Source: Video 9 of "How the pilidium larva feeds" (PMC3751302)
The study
The authors use high-speed video of live, lab-reared pilidium larvae of the nemertean worm Micrura alaskensis, held in place, to study how they feed on small swimming algae (the cryptomonad Rhodomonas, roughly 10 µm).

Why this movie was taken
To look at the buccal ridges, a pair of densely ciliated ridges along the posterior wall of the funnel-shaped buccal cavity. Transmitted-light (DIC) microscopy, greyscale, no stain or marker, untreated larvae. Two segments play one after the other. The first looks down the funnel; labels: br, buccal ridge; bf, buccal funnel; ex, exhalant gutter; st, stomach; scale bar 20 µm. The second is at lower magnification, scale bar 50 µm; the dark object entering from the left is probably the glass capillary that holds larvae by suction. Recorded at 500 frames per second and played at 30 (about 16x slow motion), so 2 ms between recorded frames; the file appears to contain repeated frames. No clock is printed.

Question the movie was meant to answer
How do the cilia of the buccal ridges move, and does their motion or the shape of the funnel change during the recordings?

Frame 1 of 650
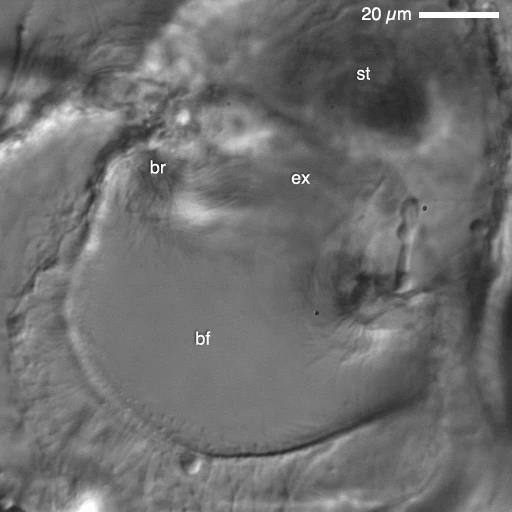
The pilidium is a drifting larva that feeds on single algal cells, and here we look down its buccal funnel, the ciliated epithelial passage from the space beneath the larval bell to the blind stomach. In pilidia generally, the ciliary band edging the lobes and lappets drives swimming and brings in prey, which must then be carried to the stomach while the surplus water leaves. The paired buccal ridges flank the exhalant gutter, so their cilia probably drive water out along it and help keep algae circulating inside; that role is inference at this stage. The recording asks how these cilia beat, and whether the beat or the funnel's shape changes, as it might if nerves or muscles intervened.

The funnel is now open, roughly 90 µm across, with a smoothly rounded wall and no obvious fold or constriction. No alga is evident in the lumen, so the ridges are seen without prey. Dense, long cilia project from the labelled ridge and from its apparent partner across the gutter, as fine streaks reaching into the lumen and gutter. Much of the remaining wall bears only a low, fine fringe, so the long cilia are concentrated at the ridges. A single frame cannot establish beat frequency, stroke direction or flow.

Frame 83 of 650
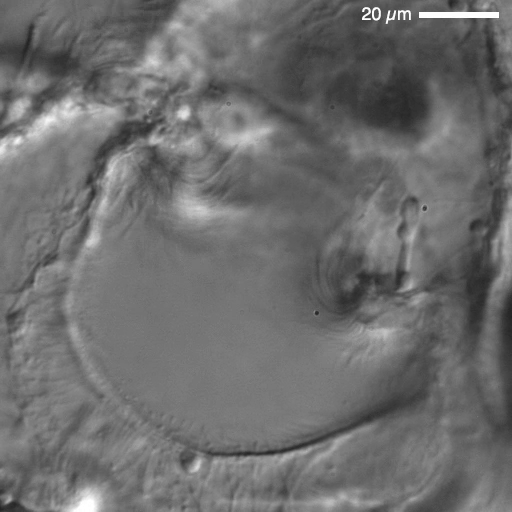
The cilia on both buccal ridges are beating actively while the funnel around them holds still. On the labelled ridge, the cilia facing the exhalant gutter alternate between extended, blurred streaks and sharply bent, nested arcs, the latter seen now. The partner ridge's cilia likewise curl into concentric arcs around its crest. These postures come and go, so they are phases of a repeated beat rather than a lasting change.

Neighbouring cilia share nearly the same curvature, so they bend in near-synchrony, probably as part of metachronal waves set by hydrodynamic coupling. The straighter shapes may belong to the effective stroke and the curled ones to recovery, but stroke direction and frequency cannot be read at this spacing.

The interval spans at most about 0.16 s of larval time, less if frames are repeated. The funnel's outline stays the same and no alga appears, so the ridges beat without visible prey and without any muscular constriction of the funnel.

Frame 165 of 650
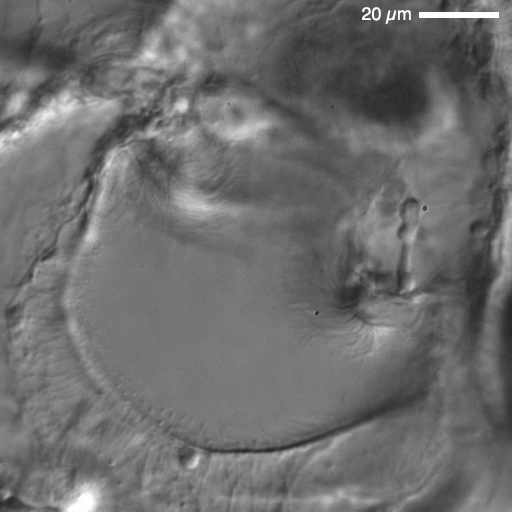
The buccal ridges keep beating without a visible pause, each cilium bending as its axonemal dyneins slide the microtubule doublets. On the ridge across the gutter from the labelled one, the cilia pass from tight arcs hugging the crest to a splayed, wavy fan reaching roughly 15 µm into the lumen, curl again, and are now fanned out once more. The labelled ridge's lumen-facing tuft likewise spreads and gathers repeatedly.

The cilia facing the gutter on the labelled ridge still form nested arcs while the opposite cilia are extended, whereas both groups were curled earlier. The two groups therefore do not hold a fixed phase, which fits local, probably hydrodynamic, coordination within each ridge better than a shared beat-by-beat command. Effective-stroke direction remains unresolved.

The funnel stays open and smoothly rounded but is not perfectly still. The tissue carrying the labelled ridge creeps nearly 2 µm away from the funnel floor's side, toward the stomach, while the floor follows by under 1 µm and the wall near the opposite ridge barely moves. Such slow, uneven movement could be weak muscle tension or a tilt of the held larva; it is not a constriction. No alga is visible, so this looks like ongoing activity that needs no prey contact.

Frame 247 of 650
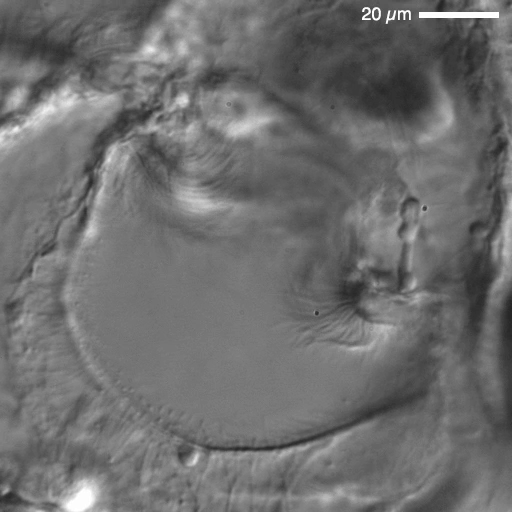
The buccal-ridge cilia are cycling regularly through their beat. On the ridge opposite the labelled one, the cilia open into a wavy fan reaching roughly 15-20 µm into the lumen, swing over toward the gutter, curl slowly into tight arcs around the crest, and fan out again, twice over. Each cycle takes about 44 frames, at most about 90 ms, and contains a single sweep, so this is one beat at about 11 Hz or more. The straight-shafted passage from lumen to gutter is brief and blurred, while the curled return occupies most of the cycle. That asymmetry suggests the effective stroke points into the gutter, as outflow would require.

The labelled ridge's tuft and gutter-facing cilia recur at nearly the same rate. After drifting apart earlier, the two ridges now keep a nearly constant offset, so their frequencies are closely matched. Similar axonemal machinery and shared fluid could explain that without neural pacing.

The funnel stays open without visible prey. Its labelled-ridge side creeps a further 1-2 µm toward the stomach, and there is no sign of muscular constriction or ciliary arrest.

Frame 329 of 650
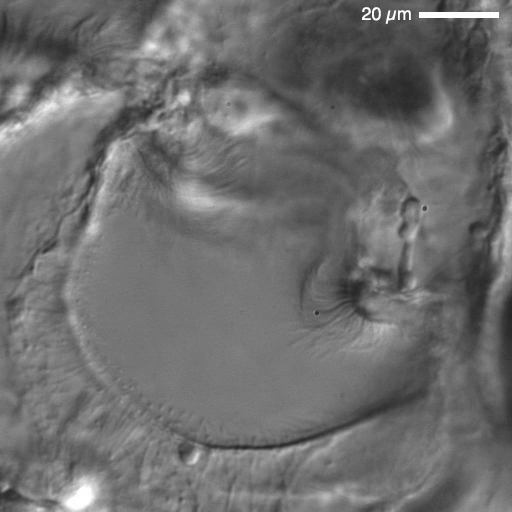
The buccal-ridge cilia keep beating, and on the ridge across the gutter from the labelled one, different parts of the beat now coexist around a single crest. Its gutter-side cilia bend into nested arcs while those facing the lumen radiate outward nearly straight, with intermediate shapes between. This graded difference supports metachronal coordination better than a simultaneous flip of the whole tuft, though the wave's direction along the ridge is not established.

The opposite ridge completes two further beats at an unchanged period of roughly 40-45 frames, each time with a quick, straight sweep toward the gutter followed by a slower curled return. The labelled ridge's cilia also spread and draw back twice, and the offset between the ridges stays nearly constant. Closely matched beats can arise from fluid coupling or from similar cilia, so this steadiness does not require a shared pacemaker, nor does it exclude neural modulation.

The funnel keeps its outline, shifting by under 1 µm, without visible prey, so there is still no evidence of constriction or arrest.

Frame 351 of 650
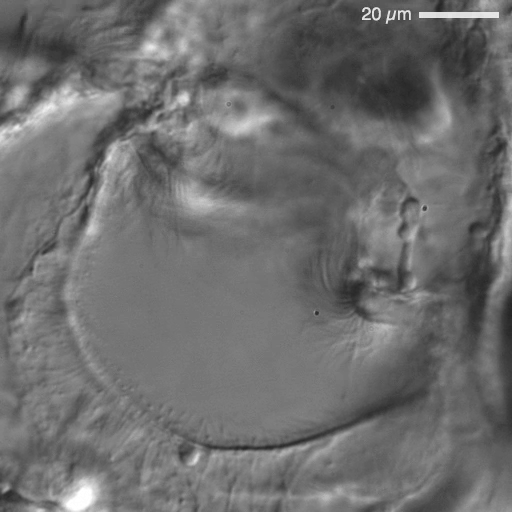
The buccal-ridge cilia now show much of a single beat as a graded sequence. On the ridge across the gutter from the labelled one, gutter-side cilia begin extended with hooked tips, straighten into the lumen, then sweep across toward the gutter within about 10 frames, at most 20 ms, and begin settling into nested arcs along its edge, while lumen-facing neighbours still project into the funnel. On the labelled ridge, gutter-facing cilia tighten into arcs and then loosen, as cilia nearer the funnel wall come into view as parallel shafts directed into the lumen. These staggered phases fit metachronal coordination.

The 22 frames cover about half of the 44-frame recurrence seen before, which is therefore one beat, at about 11 Hz or faster if frames are repeated. Fast movement with a straight shaft and slow return with a curled one are the marks of effective and recovery strokes, so these cilia probably drive water into the exhalant gutter, although no tracer particle shows the flow. The funnel itself hardly moves.

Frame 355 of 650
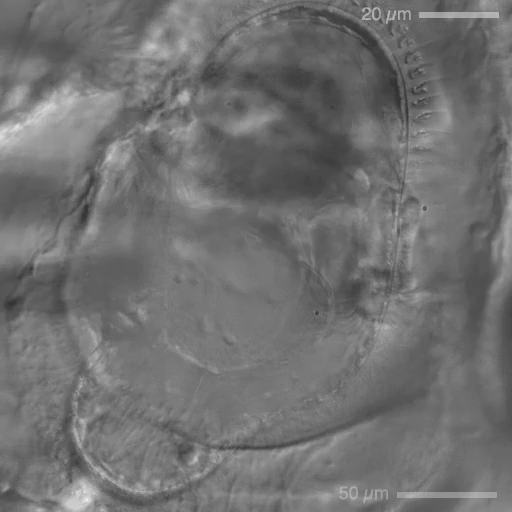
The larva has not folded or constricted its funnel here: the recording is dissolving into the second, lower-magnification segment, so two views overlap. The rounded contours that seem to crowd the lumen belong to that second view, and the fading ridge cilia have not stopped beating. The last clear view of the first segment still shows arced cilia on the ridge opposite the labelled one, in an open funnel.

The incoming view shows more of the larval body. Along one curved margin, probably part of the ciliary band edging a lobe or lappet, cilia form a row of regularly repeated clusters about 6-7 µm apart. Such spacing is what a metachronal wave looks like when frozen: neighbouring cilia differ slightly in phase, so bent and straight groups recur along the band. In pilidia this band drives swimming and the feeding current, whereas the ridges act inside the funnel. Wave direction, and whether this is the same larva, cannot be judged yet.

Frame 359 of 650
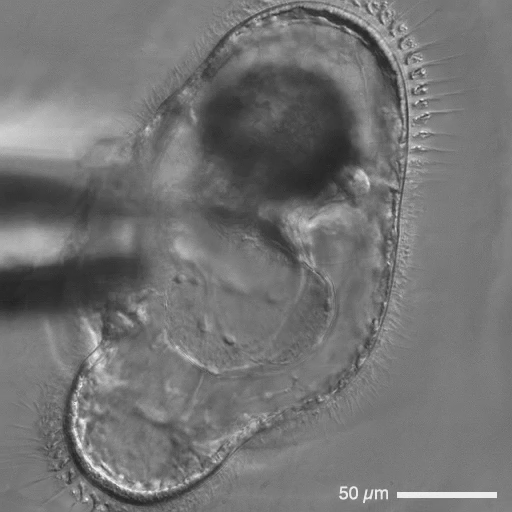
The whole pilidium is now in view, held by suction, with its long locomotory cilia confined to part of the body margin. Cilia extending some 25 µm stand in a row along one broad end and appear again at the opposite lobe, while the epidermis between them carries a shorter coat. The long ones are probably the ciliary band that swims and draws in prey. Near their bases, curled loops alternate with straight shafts every 6-7 µm, as expected if recovering and extended cilia coexist in a metachronal wave.

The loops do not visibly shift over this interval, at most 8 ms and perhaps including repeated frames, so wave travel is untested and fixed cell spacing remains possible.

Inside, the dense rounded mass about 75 µm across is probably the stomach, and the adjoining rounded chamber the buccal funnel. The funnel wall stays open and unfolded; the apparent changes come from the dissolve finishing. Ridge cilia cannot be picked out confidently yet.

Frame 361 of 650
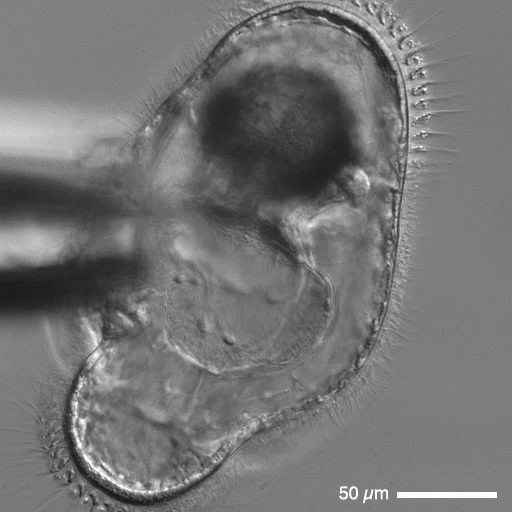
The pilidium did not visibly change its posture or funnel shape over these two frames, at most 4 ms of larval time. The differences near the holding capillary are the last of the dissolve clearing, not movement of the larval tissue there. The buccal funnel's wall keeps its smooth curve, so there is no sign of muscular constriction, although 4 ms is too brief for much contraction to show.

Along the probable ciliary band, the curled loops stay in place while the longest shafts, now reaching about 30 µm, stand out more clearly. That may be partly the cleaner image, so I would not call it a stroke. Metachronal travel therefore remains untested.

Where the funnel narrows toward the stomach, fine wavy lines lie along its wall. They are probably cilia, possibly those of a buccal ridge seen from the side, but only repeated bending would confirm that.

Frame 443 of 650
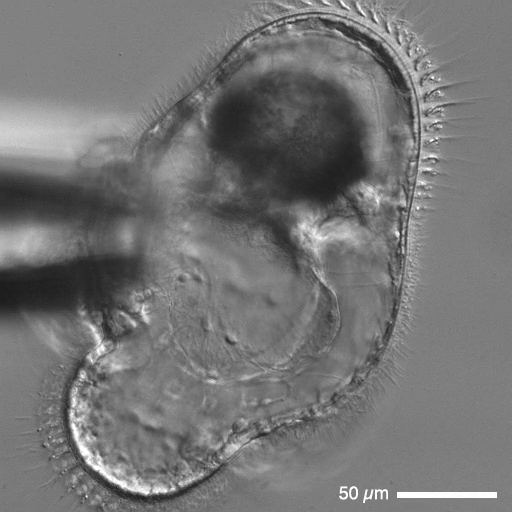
The pilidium, after holding its posture for most of the interval, suddenly swings and deforms. Within about 55 ms the stomach end moves roughly 9 µm away from the capillary and toward the funnel, while the lower lobe moves only about 2-3 µm, so much of the change is a turn of about 3° around the held point. The body also deforms: the funnel shortens by about 3-4 µm between throat and floor, its smooth outer wall kinks beside the throat, and the margin by the lower lobe puckers. The local kinking and puckering, with the capillary still, favour larval muscle pulling on the epithelia, though tilt probably adds to the effect. Fine strands crossing the gel-filled space may be muscle fibres, some coming into focus and others leaving it.

The wavy lines near the funnel's narrow end loop and straighten, confirming that they are beating cilia, probably of a buccal ridge; they blur by the end, so I cannot tell whether the movement alters their beat. Along the band, tips flicker and shafts come and go every few milliseconds. Before the swing, the clusters creep about 4 µm along still tissue in some 90 ms, as a slow metachronal pattern would and fixed cell spacing would not. No alga is evident, so the trigger is unknown.

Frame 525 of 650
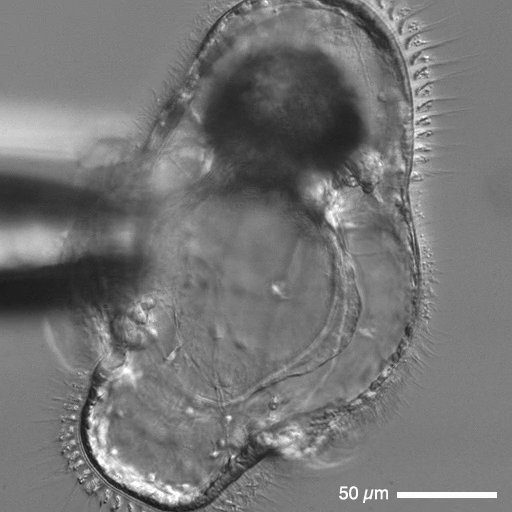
The pilidium is opening its buccal funnel, not squeezing it shut. The larva swings back by about 6-7°, past its starting posture: the throat side of the stomach moves about 15 µm away from the funnel floor, and the lower lobe swings some 12-13 µm the other way across the body. The shape changes too. The funnel lengthens from about 64 to 75 µm between throat and floor, longer than before the movement began, its outer wall moves outward by about 10 µm, and the kink smooths into a broad curve. Meanwhile the margin below the funnel puckers deeply inward and the outer epidermis near the throat dents. Most of this happens within about 100 ms, then slows into a held shape.

The first phase shortened the funnel slightly; this one expands it well beyond rest. Fine strands running from the funnel wall toward the puckered margin are probably muscles pulling it open, which could draw in water, though tilt contributes since the ridge cilia have largely left focus. In pilidia, muscular shape changes help capture prey.

A free, rounded body of roughly alga size appears out of focus in the lumen late, after the expansion begins, and hardly travels while it sharpens; a prey trigger remains unproven. Long band cilia remain extended in flickering clusters.

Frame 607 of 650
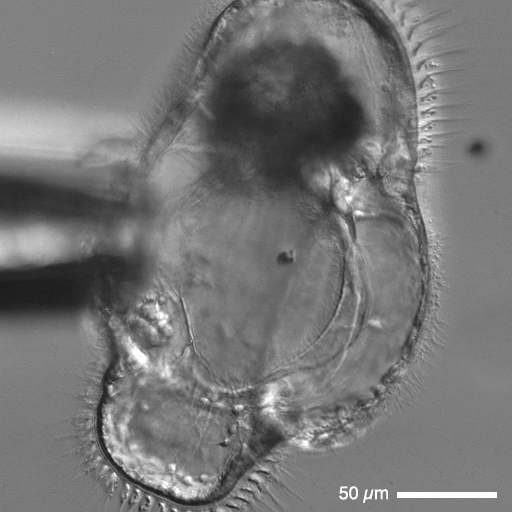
The pilidium keeps its funnel open while its posture shifts once more, now with a clear particle inside. After a near hold, most of the body moves together by about 5-7 µm, and the lower lobe by about 9 µm, over roughly 100 ms before slowing. Throat and funnel floor travel together, so the funnel keeps its length of about 75 µm rather than shortening or growing further. The margin's pucker deepens and shifts inward, which suggests muscle pull there, but much of this movement is shared by the whole larva, and the sharpening of the opposite funnel wall suggests tilt too.

The object in the lumen is now clearly a compact, free body about 8 µm long, probably a Rhodomonas cell. It travels roughly 13-14 µm toward the stomach end, farther than the tissue, at about 80 µm/s or more, probably in ciliary flow, though swimming is possible; with the funnel's length unchanged, expansion explains little of it. Because it became visible only after the funnel began opening, and did so by coming into focus, its role as trigger remains unproven. It has not been swallowed.

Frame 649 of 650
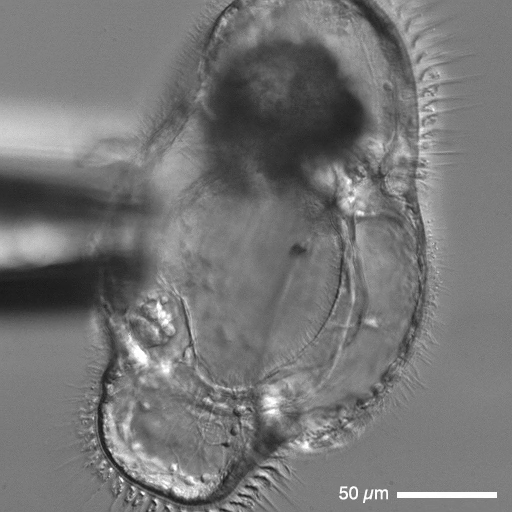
The pilidium now holds its funnel open: the floor, outer wall and pucker shift by only about 0-3 µm, so the rapid reshaping has given way to a maintained posture. Fine cilia still fringe the funnel wall, but their beat cannot be followed here.

The probable alga inside keeps moving, by about 6 µm toward the throat in at most 84 ms, while the tissue barely shifts. Continuing expansion therefore explains little of this movement; ciliary flow or the cell's own swimming is more likely. It stays free and is not swallowed.

Outside, a second body about 7 µm across, probably another alga, crosses the focal plane and then speeds toward the long band cilia, covering some 9-10 µm in about 16 ms before blurring out among them. That fits entrainment in the band's current, though capture is not seen. The band's loops and shafts change arrangement within a few milliseconds, consistent with continued beating.

Across the movie, ridge cilia beat in a funnel that at first only creeps by a few micrometres; only the second segment shows it deforming rapidly.

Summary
The pilidium combines continuous ciliary pumping with fast reshaping of its body. Times are upper limits, because frames may be repeated. In the first segment (frames 1 to about 351, at most 0.7 s), the buccal ridge cilia beat without a visible pause in an open funnel with no evident alga. They sweep quickly and nearly straight toward the exhalant gutter, then return slowly as tight nested arcs, with neighbours slightly out of step, as in metachronal coordination. They probably drive water into the gutter, but no tracer shows this flow. The funnel only creeps: tissue at the labelled ridge shifts about 4-5 µm and the floor about 2 µm.

The second segment (from about frame 355, at most 0.6 s), possibly of another larva, begins with a steady shape. By frame 443, within about 55 ms, the stomach end swings about 9 µm, the funnel shortens slightly and its wall kinks. By 525 the larva has swung back and the funnel has lengthened from about 64 to 75 µm. By 607 the body has shifted again, the margin's pucker has deepened and a probable alga is clear in the lumen. By 649 the funnel is held open, while the particle drifts toward the throat without being swallowed. The long band cilia keep flickering, with no obvious arrest.

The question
The movie answers largely for motion. Ridge cilia beat with a steady period of about 44 frames, at least about 11 Hz, with a probable effective stroke from lumen to gutter and a recovery stroke taking most of the cycle; wave direction along the ridge stays unresolved. No change or arrest of the beat is seen in the first segment. In the second, ridge cilia leave focus during the deformation, so a change there cannot be excluded. In another recording from the same study, of a larva that had captured an alga, the ridge region flickers with a period of about 27 ms, so a faster beat after capture is plausible. For shape, the funnel deforms only slowly and slightly in frames 1 to 351, then kinks by 443, expands by 525 and stays open at 649. Much of the visible displacement is a swing around the holding capillary, and some is probably tilt, but the longer funnel and the puckered margin are more than a rigid turn.

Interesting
1. Fine strands appear between the funnel wall and the puckered margin as the funnel opens (443 to 649). They may be muscles that expand the funnel and draw water in. I am moderately confident, since tilt could reveal them too. Phalloidin staining, and imaging with tracer beads while contraction is blocked, would test this.

2. A probable alga comes into focus only after the deformation starts, and keeps moving toward the throat when the tissue nearly stops. The opening could be a capture response, with ciliary flow then carrying the prey; confidence is low, because the cell may have been out of focus earlier or swimming. Presenting killed algae or beads, recorded in two focal planes, would separate trigger, flow and swimming.

3. The two ridges drift by about half a cycle relative to each other up to roughly frame 161, then keep a nearly constant offset to the end of the first segment. That fits separate, locally coordinated ridges with closely matched rates, perhaps coupled through the fluid, rather than a rigid shared pacemaker. Confidence is low to moderate, since only about eight beats are seen and the labelled ridge gives a weaker signal. Longer recordings of both ridges, with and without neural blockers, would test it.

